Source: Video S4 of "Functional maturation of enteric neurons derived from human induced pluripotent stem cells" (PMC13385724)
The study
The authors differentiate two control human iPSC lines (WAB-00033 and WAB-00263) into enteric nervous system cells, and use staining, gene expression and live calcium imaging over about two months to ask how the cells function at different ages in culture.

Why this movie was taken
It is one of the agonist recordings, here with ATP, a purinergic receptor agonist and enteric neurotransmitter. The culture is at day 43 of differentiation (label D43); which of the two lines is shown is not stated. Cells are loaded with the calcium dye Fluo-4 AM (greyscale, brighter when intracellular calcium rises). The dye does not distinguish neurons from glia. Single panel, widefield, 20x objective, 37 °C, constantly perfused; 2 Hz for 1 min, clock at top left (mm:ss). After 10 s of baseline, ATP (10 µM) is applied locally from 00:10 to 00:20, marked by a label at top right. No scale bar is given.

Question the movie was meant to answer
Does intracellular calcium in these cells change when ATP is applied, and if so in which cells, when and for how long?

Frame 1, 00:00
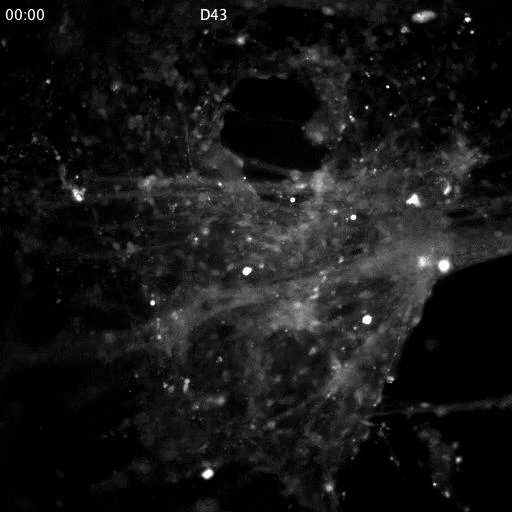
After 43 days of differentiation, this human iPSC-derived enteric culture has assembled into a connected sheet in which cell bodies crowd into patches and thick fibre bundles, probably of neurites with accompanying glia, run between them. One such cable crosses a cell-free gap to the lower right of the sheet, and others converge on the dense mass at the gap's upper corner.

In the gut, enteric neurons release ATP as a transmitter, and both neurons and glia can sense it. P2X receptors are cation channels that let calcium in and depolarise neurons, which can open voltage-gated calcium channels; P2Y receptors, prominent in enteric glia, often act through Gq and IP3 to release calcium from the endoplasmic reticulum. A brief ATP pulse therefore tests whether these cells carry working receptors and calcium stores, though Fluo-4 cannot say which cell type or receptor answers.

At this point, before ATP, most cells probably sit at low resting calcium: Fluo-4 is dim across the patches and bundles, with overlapping layers adding to the haze in widefield. The few compact, intensely bright bodies are probably dying or dye-overloaded cells rather than active neurons, but one frame cannot exclude spontaneous activity; the coming baseline seconds will test that.

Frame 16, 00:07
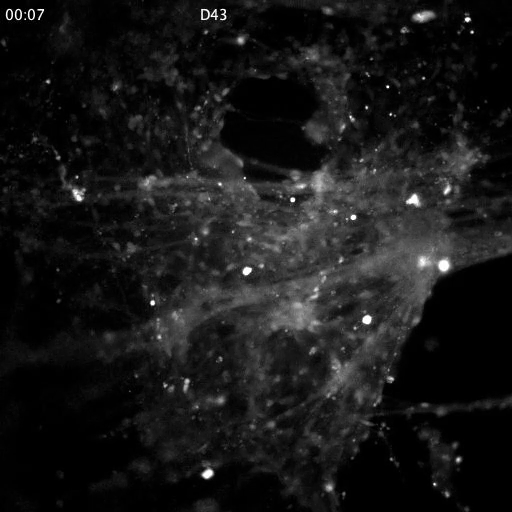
Most of the culture stays at rest through these seven seconds before ATP, but one spot is already active. A rounded mass of cells at the margin of the smaller hole starts with a bright patch that fades steadily over the whole interval, and by 00:07 a neighbouring patch in the same mass is just beginning to rise. Nothing has been applied yet, so this is probably spontaneous calcium signalling: one cell, or one part of a cell, pumping its calcium down while another starts up. A slow change in the mass's shape is less likely, because its outline stays put.

Elsewhere no patch of cell bodies, fibre bundle or bridging cable shows a Fluo-4 rise beyond a slow drift of one or two percent, and no wave crosses the sheet. There is no coordinated network activity, though seven seconds cannot rule out infrequent firing, and single action potentials could be too small to show through the widefield haze.

The compact bright bodies hold their intensity, which favours dying or dye-loaded cells over neurons caught mid-transient. Since at least one spot is spontaneously active, a rise after 00:10 must be judged by its timing and number of cells, not by its presence alone.

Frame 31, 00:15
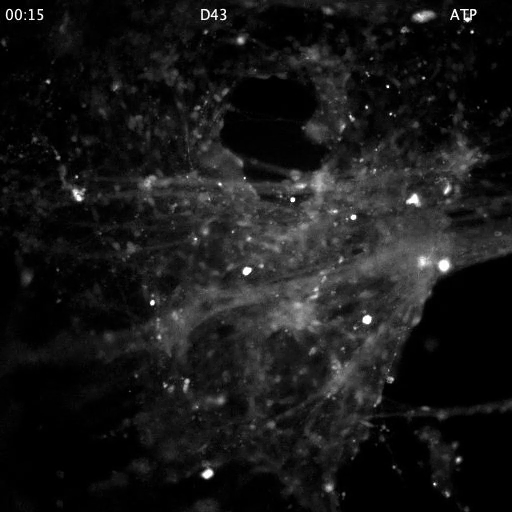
Calcium rises in a cell at the sparse margin of the sheet as the ATP application begins. This cell body was faint at rest; its Fluo-4 signal starts up in the first half second after 00:10, reaches half of its rise by about 00:10.5 and creeps to a plateau by 00:15. That speed fits P2X-mediated entry or P2Y-driven store release, and the cell itself does not move. The start is so prompt, however, that it also coincides with a jolt of flow: the bridging cable is pushed sideways and a loose bright body is washed off the sheet at the same instant. A flow-triggered or chance response therefore cannot be excluded.

The mass at the smaller hole's margin gives a second, separate transient. It climbs from about 00:07.5, peaks around 00:10 and has lost more than half of its rise by 00:15. It began before ATP, so it is spontaneous.

The crowded patches, fibre bundles and cells at the cable's attachment stay near baseline, although the cable is deflected. Most cells may lack functional receptors, or ATP may not yet have reached them or may be broken down by ectonucleotidases. No wave spreads from either active cell.

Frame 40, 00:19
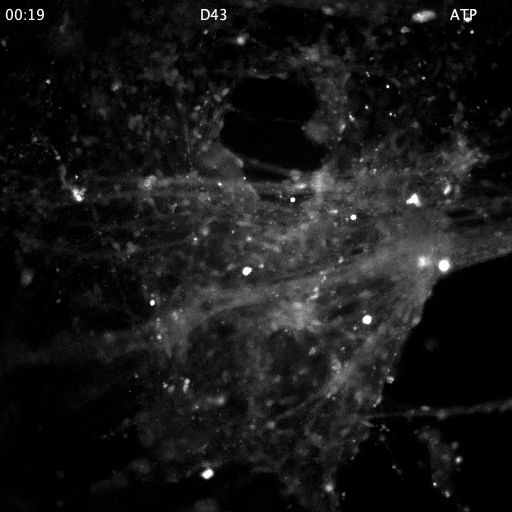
A second cell joins the response late in the ATP application. A cell body inside the sheet, below the thick curved bundle, starts to brighten at about 00:17 and peaks around 00:18 to 00:19, with a rise roughly half as large as that of the first responder. It begins with no visible jolt of flow, so it is harder to blame on mechanics. The seven seconds after ATP onset could mean slower arrival of ATP or a slower pathway such as P2Y-driven store release, but one more spontaneous event is also possible.

The first responder at the sparse margin holds its calcium at a plateau. A single action potential usually gives a shorter transient, so slowly desensitising P2X channels, or store release followed by calcium entry, could sustain it while ATP is present. The spontaneous transient at the smaller hole's margin has meanwhile fallen back to its starting level.

The crowded patches, bundles and bridging cable show no clear rise and no wave. Sparse receptor expression, ATP breakdown and uneven local delivery all remain plausible reasons for the silence.

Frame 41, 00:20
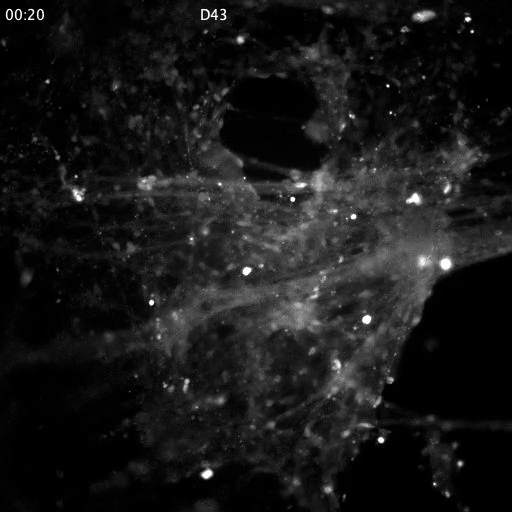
As the ATP pulse ends, several cells brighten within half a second while the culture is jolted. The bridging cable swings across the gap, probably because local flow changes when ATP is switched off. A fine beaded process below its attachment is gone from its place, and loose bright bodies near the smaller hole are washed away. Near the attachment a curved cell, a rounded neighbour, an elongated cell at the sheet's edge and others along the bundle are brighter, and a compact body just beyond them, probably the swollen base of the lost process, is suddenly intense.

Far from the cable, a cluster of cell bodies on the bundle that passes the smaller hole and a single body on the same bundle brighten too. The attached tissue moves very little, and unlabelled texture around these cells gets no crisper, so a general change of focus is a poor explanation. Calcium is probably rising, through a late purinergic response or through mechanical activation. Cultured guinea-pig and human myenteric neurons do fire when their neurites are deformed (PMC4569744), but one frame cannot separate these causes.

The first responder stays elevated, and no wave crosses the crowded patches.

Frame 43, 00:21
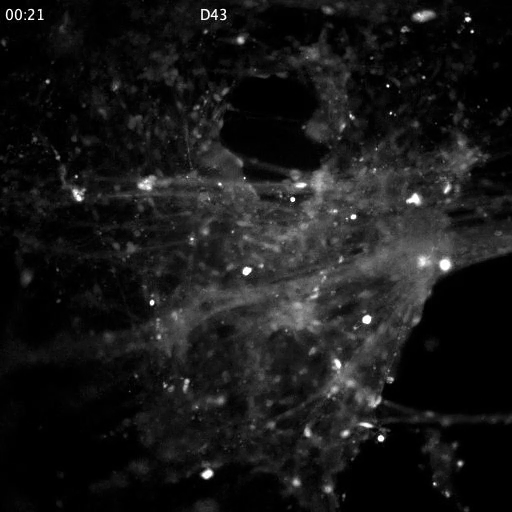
Calcium is probably climbing in two separate groups of cells at once, just after ATP has been switched off. Where the cable joins the sheet, the curved, rounded and elongated cells and others along the nearby bundle brighten step by step over about a second. In the same frames the cell cluster on the far bundle, beyond the smaller hole, brightens in the same graded way, and fainter rises appear at a few other spots in the sheet. A change of focus at the jolt would give one step, whereas these cells keep climbing while the tissue under them stays still.

Starting about ten seconds after ATP onset, this could be a late purinergic response if ATP reached these cells slowly or was spread by the change of flow. Cable tension opening mechanosensitive channels, or stretched cells releasing their own ATP, could act at the attachment, but they explain the distant cluster less easily; a flow change felt across the whole dish would reach both. The groups rise almost together with no travelling front, so a shared stimulus seems likelier than cell-to-cell relay.

The first responder is still up, and the smaller response inside the sheet has begun to fade.

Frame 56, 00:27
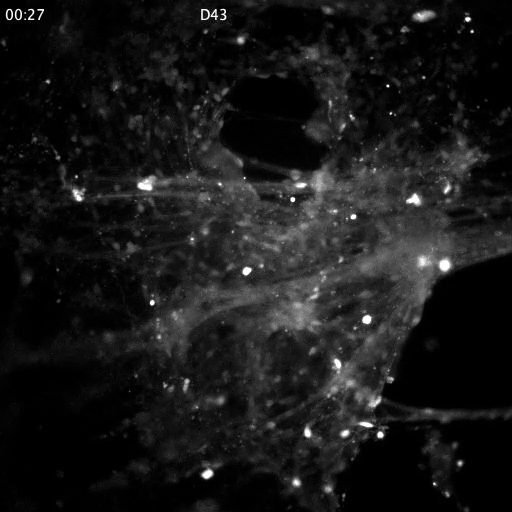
The responses now separate by how fast the cells clear their calcium. The first responder has started down but keeps about 60% of its rise at 00:27, seven seconds after ATP ended, so pumps and exchangers are clearing it slowly. The cell inside the sheet has returned to baseline, giving a transient of about ten seconds, and two faint late spots have largely faded as well.

The late groups behave differently. The curved, rounded and elongated cells and the cluster on the far bundle climb for several more seconds and stay high, with the brightest reaching the top of the recorded range, so a further rise or a small fall would be hidden. A cell at the cable's root peaks at about 00:24 and has begun to fade.

A slender cell beside the smaller hole, an oval body with a thin tail, brightens smoothly from about 00:23 to 00:27. It does so seconds after the jolt, while its neighbours neither move nor sharpen, so it is probably a delayed calcium rise. Local relay, ATP released by active neighbours or spontaneous activity could each have started it. No wave crosses the sheet.

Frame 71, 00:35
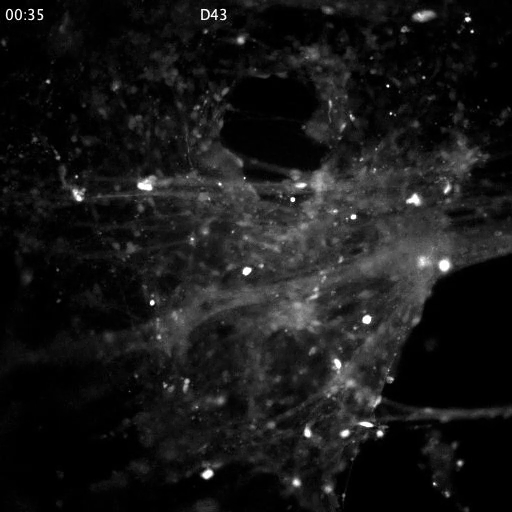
Several late responders now start to recover while others hold. The cell at the cable's root fades clearly, to a little over half of its peak, and the compact body beyond it and the single body on the far bundle dim slightly. The curved, rounded and elongated cells and the far bundle cluster show no fall, although the brightest sit near the top of the recorded range, where a small decline would not show. Some cells are therefore clearing calcium faster than others within the same patch and after the same disturbance, which a shared change of focus would not produce.

The first responder continues down to about 40% of its rise. Its clearance is slow, closer to ten seconds for half recovery than to the one or two seconds of a brief spike train.

The slender cell by the smaller hole stays bright. Continued calcium entry, prolonged store release or poor clearance in strained cells could all hold calcium up; in mouse colon, enteric glia can show longer calcium responses than neurons (PMC4639702), but Fluo-4 cannot say which cells these are. A fine process comes into view along the sheet's edge below the cable, possibly the beaded one settling there. No wave appears.

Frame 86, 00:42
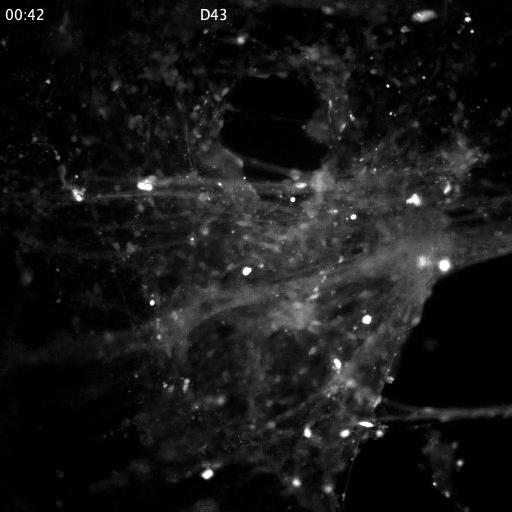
The culture recovers unevenly over these seven seconds. The compact body just beyond the cable's attachment dims by more than a tenth, the cell at the cable's root loses roughly another quarter of what remained, and the single body on the far bundle fades a little further. These cells are probably returning calcium to stores and the outside, over tens of seconds.

The curved, rounded and elongated cells and the far bundle cluster stay as bright as at 00:35, and the slender cell by the smaller hole does too. They have now been high for 15 to 20 seconds with no sign of recovery, which a simple receptor-driven transient would not usually do; continued calcium entry, or damage to cells strained by the jolt, could. Their neighbours are fading in the same plane, so a lasting shift of focus is not enough.

The first responder has stopped falling and sits at a little under half of its rise, so its calcium has not fully returned to rest. No rebound, oscillation or wave appears in the crowded patches or bundles.

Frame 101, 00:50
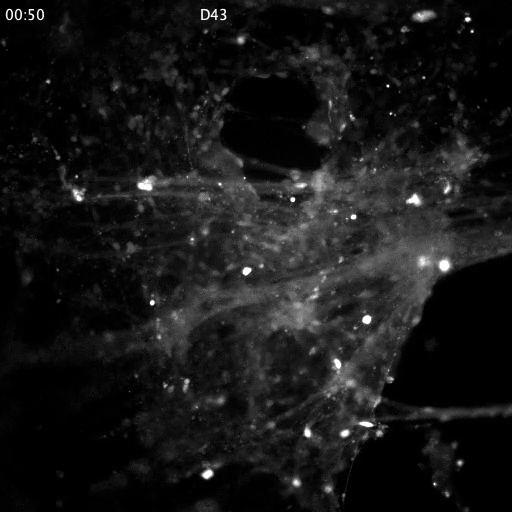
A fresh calcium transient begins in the mass at the smaller hole's margin, 26 seconds after ATP ended. A patch on its side away from the hole rises from about 00:46 and peaks near 00:50, while the rest of the mass and the surrounding fibres stay still. This mass was already active before ATP, in other patches, so repeated spontaneous signalling is the best explanation, and it shows that the culture is not silent between stimuli.

The late responders keep recovering at different rates. The compact body beyond the cable's attachment dims by about another fifth, and the cell at the cable's root and the body on the far bundle fall slightly. The curved, rounded and elongated cells, the far bundle cluster and the slender cell by the smaller hole do not change. Probably some cells clear their calcium load through pumps and exchangers while others face continued entry or clear it poorly.

The first responder stays a little under half of its rise above rest. No wave crosses the crowded patches or bundles.

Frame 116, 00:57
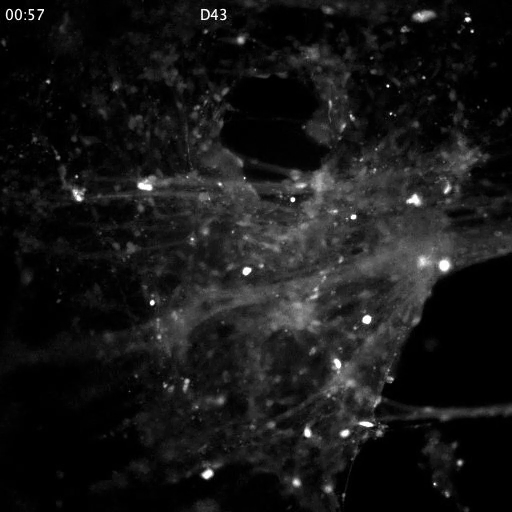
Calcium recovery continues, and it now includes part of a group that had held steady. In the cluster on the far bundle, the upper cell bodies dim clearly from about 00:51 while the lower ones stay bright, so members of one clump are clearing calcium at different times. The compact body beyond the cable's attachment keeps fading at about the same pace as before, and the single body on the far bundle is nearly back to its starting level. Such cell-by-cell decline fits slow calcium clearance better than a shift of focus.

The transient in the mass at the smaller hole's margin falls back over these seconds, so it lasts roughly ten seconds, like the earlier one there. The first responder drops a little more but stays about a third of its rise above rest.

The curved, rounded and elongated cells and the slender cell by the smaller hole remain bright nearly 40 seconds after ATP ended. Sustained entry or injury is possible in those cells. The wider sheet stays near baseline, which does not prove that receptors are absent, because local delivery, ATP breakdown and widefield haze could each hide responses.

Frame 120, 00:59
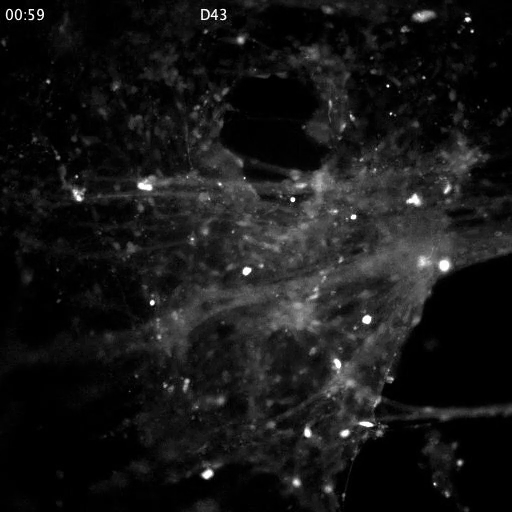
The recording ends with the culture still recovering, and nothing new happens in these last two seconds. The first responder remains about a third of its rise above rest. The compact body at the cable's attachment and the upper part of the far bundle cluster are still well above their starting levels but lower than at their peaks, while the single body on the far bundle has almost returned.

The curved, rounded and elongated cells at the attachment and the slender cell by the smaller hole have not faded. The recording stops before it can show whether these cells recover, as a long calcium response would, or stay high, as damaged cells would.

A second ATP pulse after washout, a matching pulse of plain solution and a purinergic blocker would separate receptor-driven responses from those set off by flow. Staining the same cells afterwards for neuronal or glial markers would show which type made them.

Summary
This day-43 enteric culture forms a sheet of crowded cell bodies joined by fibre bundles and a cable crossing a cell-free gap. Extracellular ATP can raise calcium through P2X channels or P2Y-driven store release; pumps and exchangers then clear it. Before ATP the sheet was quiet except for a mass of cells at the smaller hole's margin, where one patch was fading and another rose from about 00:07.5; a third patch there fired near 00:46, so this site is spontaneously active.

A cell at the sparse margin rose within half a second of ATP onset, held a plateau through 00:19 and then recovered slowly and incompletely. A cell inside the sheet gave a smaller, roughly ten-second rise from about 00:17. At 00:20, as ATP ended and the cable swung, about a dozen cells brightened together near the cable's attachment and on a distant bundle, climbing for several seconds. A slender cell by the smaller hole followed from 00:23. Some of these faded over tens of seconds and others stayed high to 00:59. No wave crossed the sheet, and most cells stayed near baseline.

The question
Partly answered. Calcium changes in a small minority of cells. The marginal cell is the clearest during application: dim at 00:00, bright at 00:19, still at about 60% of its rise at 00:27 and about a third at 00:59. The cell inside the sheet rises and recovers between 00:17 and 00:27. The larger group rises from 00:20; its graded climb, unequal decay and unchanged surrounding sharpness make focus a poor explanation, so these are probably calcium responses. Their cause is open. The flow visibly jolts the tissue at both the start and the end of ATP, and the marginal cell and the large group begin at exactly those moments. In the study's day-43 recording with the nicotinic agonist DMPP, the sheet rose broadly about five seconds after the label, and switching off moved fibres but was followed by only one clear new bright cell, so a jolt does not always activate cells and drug arrival can lag. There is no vehicle control or blocker here, and Fluo-4 does not identify neurons or glia.

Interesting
1. Responders differ more in recovery than in onset: about ten seconds, tens of seconds, or no recovery by the end. Enteric glia can show prolonged calcium responses (PMC4639702), so the long ones could be glia, or cells with sustained entry or injury. Confidence is moderate for the timing, low for the cause. Longer recording with repeated ATP, P2X and P2Y blockers and cell-type staining afterwards would test this.

2. The large group starts as ATP ends and flow jolts the culture. Late ATP arrival, mechanical activation and ATP released by stretched cells all fit. Cultured guinea-pig and human myenteric neurons fire when neurites are deformed, but human bursts last about 1.4 seconds (PMC4569744), which suits a trigger better than a response lasting over 35 seconds. The distant bundle cells argue against a purely local pull by the cable. Confidence is low. Vehicle puffs with a tracer dye, gentle cable pulling, and apyrase would separate these; a Piezo-directed blocker alone may not, since GsMTx4 did not affect enteric neuron mechanotransduction (PMC11274378).

3. The cable swings but stays attached by a branching root, while a beaded process beside it vanishes from its place at 00:20 and a compact bright body appears at its base. The process may have been torn or swept aside, and injury could explain the base's abrupt calcium load. Confidence is moderate for the anchoring, low for the injury. Laser-cutting the process and imaging calcium with membrane-labelled neurites in three dimensions would test this.

